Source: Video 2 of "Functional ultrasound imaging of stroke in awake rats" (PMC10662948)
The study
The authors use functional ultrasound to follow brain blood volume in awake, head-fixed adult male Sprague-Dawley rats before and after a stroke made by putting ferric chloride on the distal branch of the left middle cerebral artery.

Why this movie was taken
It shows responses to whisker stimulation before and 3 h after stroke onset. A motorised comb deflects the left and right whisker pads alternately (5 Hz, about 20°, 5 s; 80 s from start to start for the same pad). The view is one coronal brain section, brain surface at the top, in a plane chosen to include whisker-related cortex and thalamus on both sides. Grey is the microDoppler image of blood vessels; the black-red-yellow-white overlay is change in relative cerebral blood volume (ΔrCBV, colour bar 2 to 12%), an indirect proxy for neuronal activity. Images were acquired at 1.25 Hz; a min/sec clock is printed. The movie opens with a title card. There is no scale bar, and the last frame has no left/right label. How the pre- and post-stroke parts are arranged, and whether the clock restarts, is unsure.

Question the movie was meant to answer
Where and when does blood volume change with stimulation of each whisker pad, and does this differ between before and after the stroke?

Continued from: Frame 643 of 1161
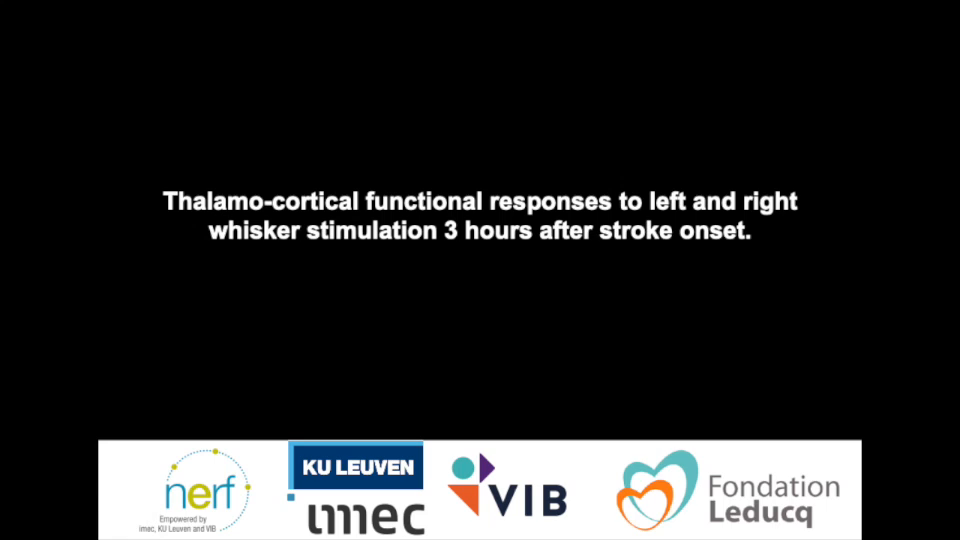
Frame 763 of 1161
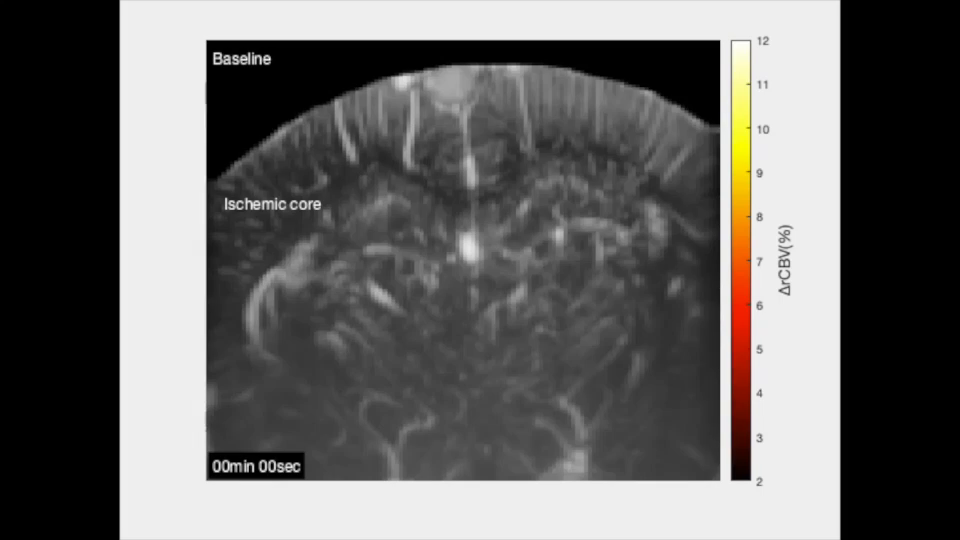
Three hours after stroke onset, the left lateral cortex has lost much of its moving blood, while the rest of the section stays perfused. The tissue labelled as ischemic core, in and below lateral cortex, is dark: the vascular image there is about 60% dimmer than before, against about 14% in right lateral cortex. This fits failed supply from the clotted middle cerebral branch. MicroDoppler misses very slow red cells, so flow there may be sluggish rather than absent. In the study's other movie, a continuous recording, left lateral blood volume falls to about a quarter within minutes and stays there for three hours.

Medial left cortex keeps a few bright penetrating vessels, probably fed by the anterior cerebral artery, perhaps with collaterals, but the tissue as a whole is dimmer by about as much as medial right cortex, so more flow there is not shown. Thalamic vessels dim by similar small amounts on both sides, so left VPM/Po appears to retain its supply, and any weakened response there would suggest lost cortical drive.

The clock has restarted and no ΔrCBV overlay appears, so whisker function is untested. If percentages are taken from this new baseline, small changes in the core could look large or noisy.

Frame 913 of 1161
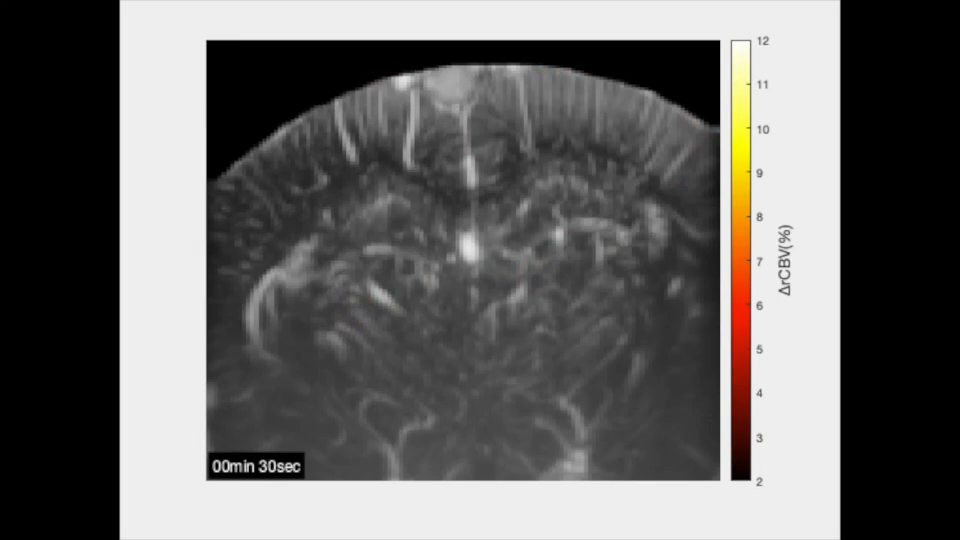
The stroke has cut the left whisker pathway between thalamus and cortex: touch still reaches the thalamus, but barrel cortex no longer raises its blood volume. Right-pad touch runs from 20 to 25 s. Left VPM/Po crosses the cutoff at about 22.5 s, as promptly as before the stroke, is widest at 23 s and fades below it by 29 s. Left S1BF and the deeper lateral focus, both strongly active before, stay below the cutoff throughout.

The relay through brainstem therefore still works, and thalamic vessels can still dilate without a detectable cortical response. The thalamic response is weaker, however: about 4 to 5% over roughly 60% of its former peak area, against 6 to 7% before. Lost corticothalamic drive is a plausible cause, since silencing layer 6 feedback suppresses Po responses to whisker deflection in awake mice [PMC12796580], but one trial cannot establish it. Barrel neurons are probably silenced by ischaemia, though surviving activity without vascular reserve would look the same.

Two brief rises accompany the touch. One, near 6%, appears at 22 to 23 s in right dorsomedial thalamus beneath the hippocampus, with a faint left counterpart; the other, near 4%, in upper right lateral cortex at 23.5 to 25 s, with edge flecks. Arousal, ipsilateral input or slight movement could each explain them.

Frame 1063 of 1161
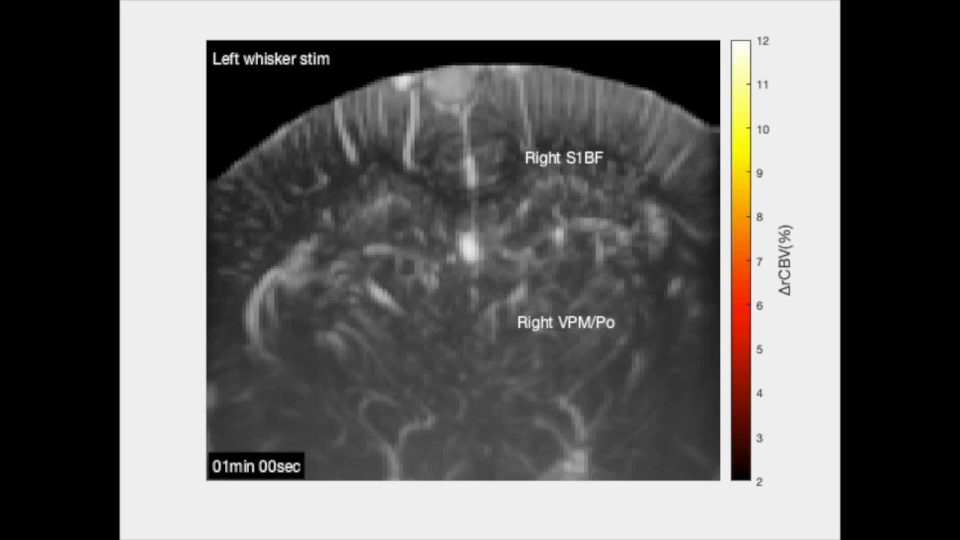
The right whisker pathway, spared by the clot, is just starting to be tested three hours into the stroke. Left-pad touch is labelled at 60 s, yet right S1BF and right VPM/Po remain below the cutoff. This silence is expected: before the stroke, right barrel cortex took about 2 s to respond, because arterioles dilate far more slowly than spikes arrive.

Left barrel cortex shows no rise at any moment between the end of right-pad touch and this new stimulus, so its response is absent rather than merely delayed. Thalamus and right cortex are also quiet over this interval, apart from a trace of signal at the brain surface near 50 s. The unstimulated rises that came and went in right cortex before the stroke are nearly absent, which makes the silence of the left barrel field easier to trust, although fewer small movements would have the same effect.

The grey vessel image does not change during this recording and is probably a fixed average, so it shows reduced supply but cannot report reperfusion or its moment-to-moment course.

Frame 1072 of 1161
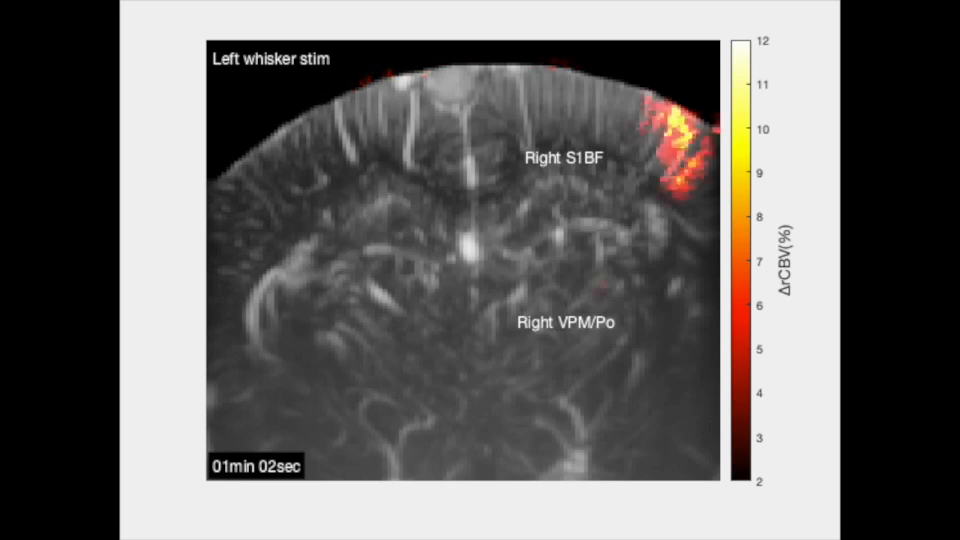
The right whisker pathway still drives its cortex three hours after the opposite hemisphere was starved. Right S1BF stays below the cutoff at 61 s, then at 62 s a weak upper-cortical focus gives way to a 4 to 8% rise through most of the cortical depth, closely resembling the pre-stroke response at the same clock time. The upper focus sits where the rise becomes strongest, so it may simply have crossed the cutoff first.

Timely arteriolar dilation here argues that a stimulus failure or brain-wide loss of neurovascular coupling does not explain the silent left barrel field; the failure is probably local to the ischaemic territory. Left cortex remains quiet. A faint fleck near right VPM/Po may be the thalamic response starting, but is too small to count yet.

Flecks along the brain edge at 61 s suggest slight movement at the start of this touch too, though the hippocampal vessels do not brighten as they did before the stroke.

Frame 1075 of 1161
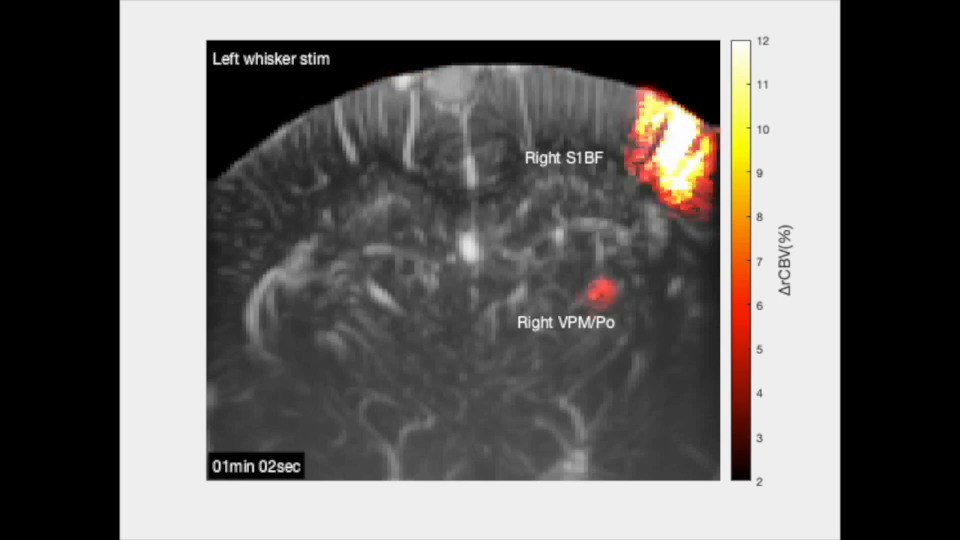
The right whisker pathway is now engaged in both thalamus and cortex, so its full sequence survives three hours after the opposite hemisphere's stroke. Within about a second, the core of right S1BF climbs from 4 to 8% to the top of the scale, while weaker territory spreads medially and down the lateral cortex. As before the stroke, this probably means many penetrating arterioles dilating together, with horizontal axons and conducted dilation recruiting the fringe. A slanting medial gap remains, much like the late-filling vessel seen earlier.

Right VPM/Po grows into a compact focus of about 4 to 6%, so the faint fleck was probably the thalamic response starting. It again becomes visible after cortex and is at least as large as before the stroke at this stage. Left cortex stays quiet and the edge flecks have nearly gone, making movement an unlikely cause.

Ceiling clipping would hide any exaggerated cortical response, which loss of callosal inhibition from the injured side could produce.

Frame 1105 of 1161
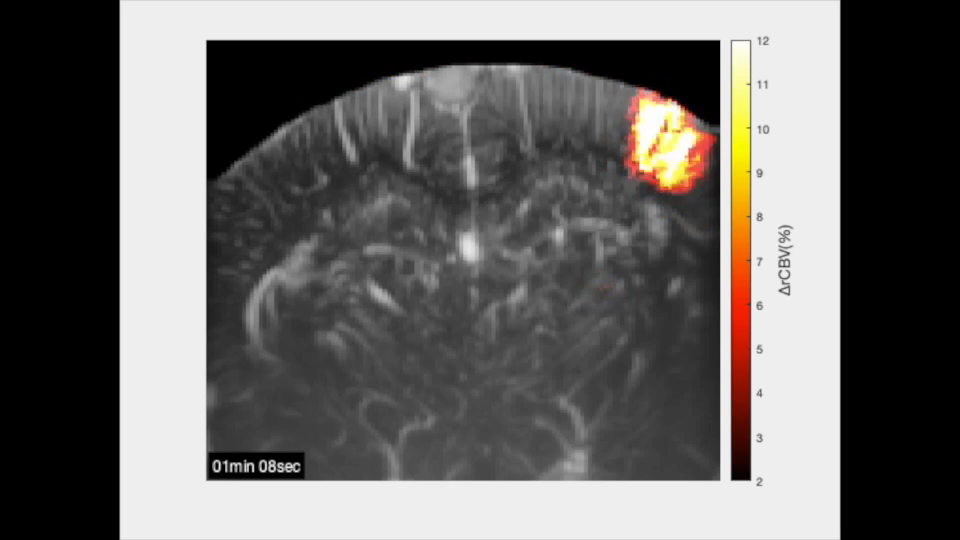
The right whisker pathway reaches full response and begins to recover, much as before the stroke. By 64 s nearly all of right S1BF is at the top of the scale, with the rise extending down lateral cortex, and right VPM/Po peaks near 8% at its core, at least matching the 7 to 8% of its pre-stroke trial. Thalamic relay and arteriolar dilation therefore look preserved on this side, although clipping hides the true cortical peak. The weak fringe that spread far medially before the stroke is now narrow, which may reflect trial-to-trial variation.

After touch ends, VPM/Po falls below the cutoff just after 68 s, while S1BF retreats from its medial and deep lateral margins and then breaks up. Weaker rises cross the cutoff sooner, so this order need not mean faster thalamic vessels. The slanting medial gap never reaches the ceiling, suggesting a large vessel with a smaller fractional change rather than just late filling.

Left lateral cortex, which briefly rose at 64 s before the stroke, now stays silent. Ischaemia could have abolished a callosally driven response, but that earlier signal was too brief to be sure.

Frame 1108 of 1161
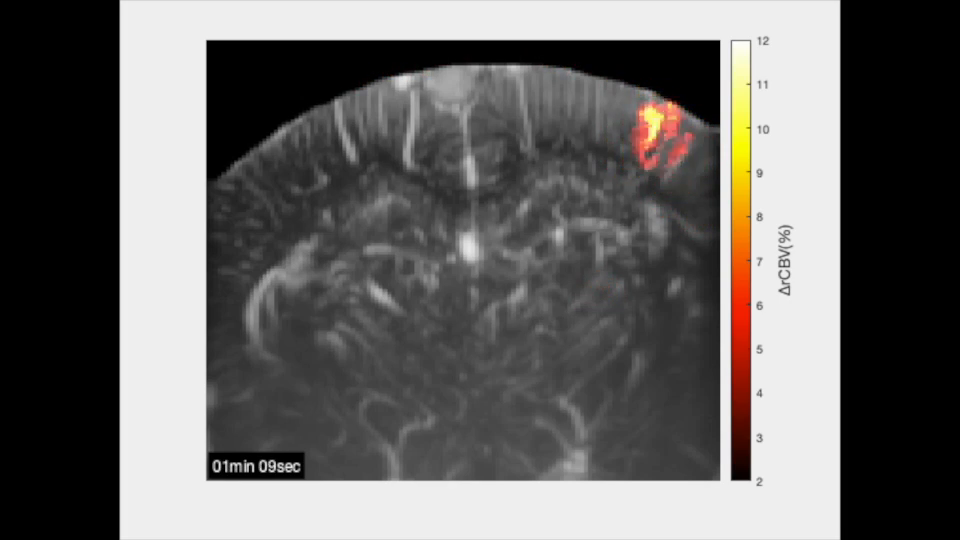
The right barrel cortex sheds much of its extra blood within about a second, some 4 to 5 s after left-whisker touch ended, closely repeating its pre-stroke recovery at the same clock time. Much of S1BF was at or near the top of the scale at 68 s. Late in the 69th second its deep and lateral margins have dropped below the cutoff, leaving an upper-cortical core near 7 to 8% and weaker strips of about 4 to 5% beneath and beside it. The fall is a little less abrupt than before, but neighbouring movie frames are blended, so the exact rate is uncertain.

The repeat makes movement or noise a less likely cause of the steep pre-stroke drop. Arterioles across the field have probably regained tone together, while the superficial core may be venules draining towards the pia or lingering upper-layer activity. Slanting gaps widen where large vessels probably dilate proportionally less.

VPM/Po has essentially cleared and left cortex stays quiet, so vascular recovery on the spared side looks intact so far.

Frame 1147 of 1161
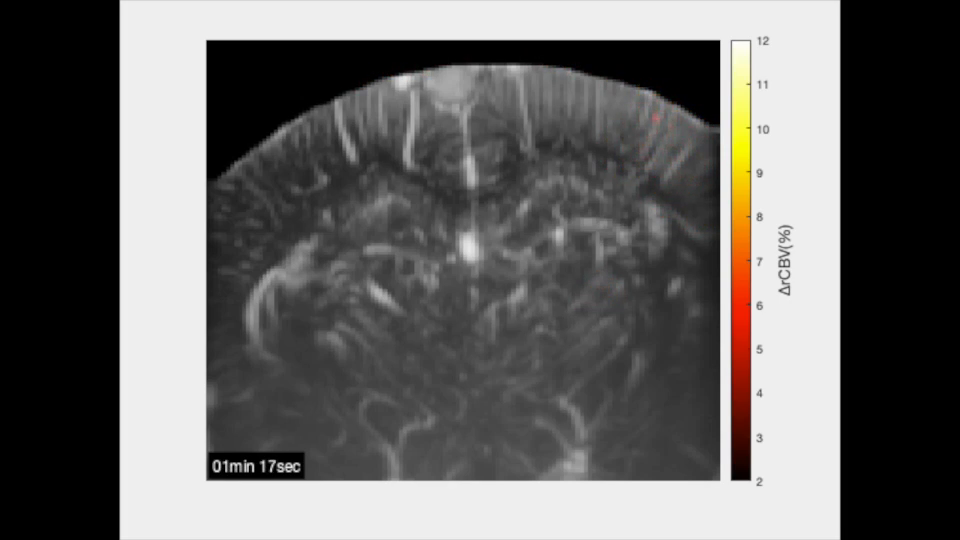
The right barrel cortex returns to rest about 12 s after left-whisker touch ended, again through a dip and a rebound. Blood volume weakens to patchy fragments near 4% at 70 s, recovers by 72 s to about 4 to 8% in two zones with a wider, deeper and more lateral fringe, then shrinks steadily. An upper-cortical remnant survives at 76 s, and only a fleck is left at 77 s.

The same dip and rebound occurred before the stroke, deeper and about a second later at its peak, and the left barrel field showed a shallower one at matching delay after right-pad touch. Three repeats make random fluctuation unlikely and favour a cause tied to touch: perhaps arteriolar tone overshooting and rebounding, like the oscillations reported in awake rats during whisker pad stimulation [PMC3556776], or the comb brushing the whiskers as it returns. Silent VPM/Po gives no support to renewed touch, though a weak thalamic response could be hidden.

Left cortex stays quiet. The spared hemisphere therefore keeps both its response and its recovery pattern. The detected loss is on the left, where barrel cortex and its deeper lateral neighbour are silent and VPM/Po is weakened, within the limits of single trials and a clipped scale.

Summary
Whisker touch crosses through the brainstem to the opposite VPM/Po thalamus, which drives barrel cortex (S1BF). Active tissue dilates its arterioles, and ΔrCBV reports the resulting rise in blood volume.

Before stroke, right-pad touch (20-25 s) raised left S1BF by 22 s and then to the top of the scale, with a separate deeper lateral focus. Left VPM/Po rose more weakly, peaking at 6-7% at 26 s, and cortex cleared by 37 s. Left-pad touch at 60 s raised right S1BF from 62 s, saturating by 64 s. Right VPM/Po reached about 7-8%, and S1BF had cleared by 76 s.

Three hours after stroke onset, with the clock restarted, left lateral cortex had lost much of its detectable flow. Left VPM/Po still rose from about 22.5 s to 29 s, but only to about 4-5%, while left S1BF and the deeper lateral focus never crossed the cutoff. Right S1BF again responded at 62 s and saturated by 64 s, with VPM/Po near 8%. Cortex returned almost to rest by 77 s.

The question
Before stroke, each pad raises blood volume in the opposite S1BF within about 2 s, then more weakly in the opposite VPM/Po (frames 352-385 right pad, 553-586 left pad). Three hours after stroke onset, the right pad still engages left VPM/Po, on time but more weakly, and not left S1BF (frames 875-905), while the left pad's responses are preserved (frames 1063-1147).

The movie clearly answers where and when the responses differ, but only partly how much. It shows one trial per pad and state, and the overlay adds to the grey image and saturates from about 11%. Nor can it separate silent neurons from vessels unable to dilate.

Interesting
1. S1BF dips about 5-6 s after touch ends and rebounds at about 7-8 s in all three visible cortical responses: left before stroke (low 30 s, rebound 32 s) and right before (71 s, 73 s) and after (70 s, 72 s). I am fairly sure of the repeat, unsure of its cause. Rebounding arteriolar tone is plausible, since blood volume oscillates in awake rats during 5 Hz whisker pad stimulation without matching neuronal changes [PMC3556776]; the returning comb brushing whiskers is another. Whisker video, comb-only trials and unclipped averages would test it.

2. Left VPM/Po is weaker after stroke (about 60% of its peak area), while right VPM/Po is at least as strong as before and baseline thalamic perfusion changes equally on both sides. Lost corticothalamic drive could explain this; silencing layer 6 feedback suppresses Po whisker responses in awake mice [PMC12796580]. Confidence is moderate for the weakening in these trials, low for its cause. Many trials with thalamic electrodes would test it.

3. Left lateral cortex rose weakly during left-pad touch at 64 s before stroke, where the deeper lateral focus lies, but not after. Ischaemia may have abolished a callosally driven response, perhaps in secondary somatosensory cortex. Confidence is low: it was one 1.5 s event, possibly movement or comb noise. Many trials, electrodes and silencing right S1BF before stroke would test it.

A few medial left vessels look brighter after stroke, but medial cortex as a whole is dimmer, and in the study's other movie medial blood volume is below baseline at three hours, so extra collateral flow is not shown.

